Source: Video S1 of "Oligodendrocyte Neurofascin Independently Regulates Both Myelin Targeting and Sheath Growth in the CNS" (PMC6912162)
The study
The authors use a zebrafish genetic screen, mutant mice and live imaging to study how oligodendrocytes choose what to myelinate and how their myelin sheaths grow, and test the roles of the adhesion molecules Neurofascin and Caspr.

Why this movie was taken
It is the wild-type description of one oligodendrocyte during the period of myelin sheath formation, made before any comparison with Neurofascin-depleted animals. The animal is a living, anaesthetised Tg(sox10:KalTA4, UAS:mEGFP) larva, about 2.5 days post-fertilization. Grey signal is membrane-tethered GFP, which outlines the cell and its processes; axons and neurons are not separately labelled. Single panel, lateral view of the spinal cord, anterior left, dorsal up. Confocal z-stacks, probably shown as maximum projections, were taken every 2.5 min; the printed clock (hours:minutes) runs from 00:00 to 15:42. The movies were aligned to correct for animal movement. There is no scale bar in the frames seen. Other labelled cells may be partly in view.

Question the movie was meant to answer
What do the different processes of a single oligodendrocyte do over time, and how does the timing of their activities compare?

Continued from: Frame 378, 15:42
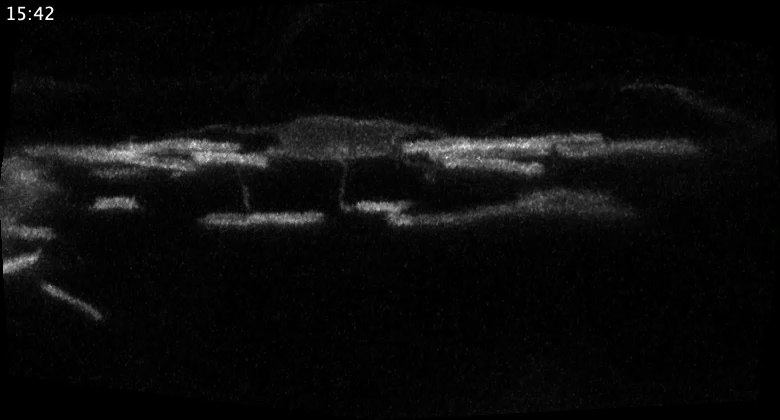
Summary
An oligodendrocyte samples axons with labile processes, keeps some contacts and lengthens them as sheaths. Here, membrane-tethered GFP shows a branched cell at 00:00 whose ventral cross-cord processes are mostly lost by 00:40, although the longest one in view probably belonged to a cell below. Until about 04:40 it extends and withdraws processes within minutes, while short axon-aligned segments appear, shrink and reform. From 04:52 to 06:15 membrane gathers into blunt segments on thin stalks. The last long explorer withdraws between 06:20 and 07:17, leaving a bar at its axon-level branch point. By 08:57 the cell is mainly consolidating. Until 15:42 it lengthens selected segments over hours: the anteroventral one more than triples from 08:57 and the lowest posterior one about doubles, while the bar gains no net length and others dwindle to remnants. Axonal adhesion probably stabilises contacts and membrane delivery probably drives elongation, but neither was tested, and wrapping was never resolved.

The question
One oligodendrocyte's processes explore, retract, form axon-aligned segments, pause, elongate or shrink, each on its own schedule. At 02:07 and 04:40 exploring processes coexist with short segments, sometimes on the same branch. Between 08:57 and 15:42 some segments elongate while the bar does not. There is still a cell-wide trend: exploration dominates early, and no new long explorer appears after about 07:17. That fits other zebrafish oligodendrocytes of this age, which form and lose many ensheathments for about 4 to 8 hours, then stop making new ones and keep only about 10–20% (PMC10198724). The movie answers clearly for process timing but only partly for ensheathment, because axons are unlabelled and sheaths are inferred from persistence, blunt ends and growth. One cell cannot show how typical this is, and Neurofascin and Caspr are not tested.

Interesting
1. The bar forms at the explorer's mid-shaft branch point (bead at 04:40, crossbar by 04:52, joined by a second piece from 06:35) while the tip is later lost. Sheaths may start along a process, not only at its tip. Confidence is moderate. Label axons and actin, and follow many branch points to see where wrapping starts.

2. Growth is lopsided and can change ends: the lowest posterior segment extends mainly toward the soma, while the anteroventral one grows almost only posteriorly until about 10:30, then mostly anteriorly from about 13:00. Edges may be controlled separately by axonal adhesion, neighbouring sheaths or vesicle release. I am fairly confident in the asymmetry, but not its cause. Track both edges with labelled axons and Caspr, and silence or ablate single axons.

3. A stacked segment becomes a dome by 12:57 and merges into a broad, dim swelling by 15:42. Membrane may be spreading over a neuronal cell body, or two overlapping sheaths may lie out of focus. Confidence is low. Label neurons, or use correlative electron microscopy.

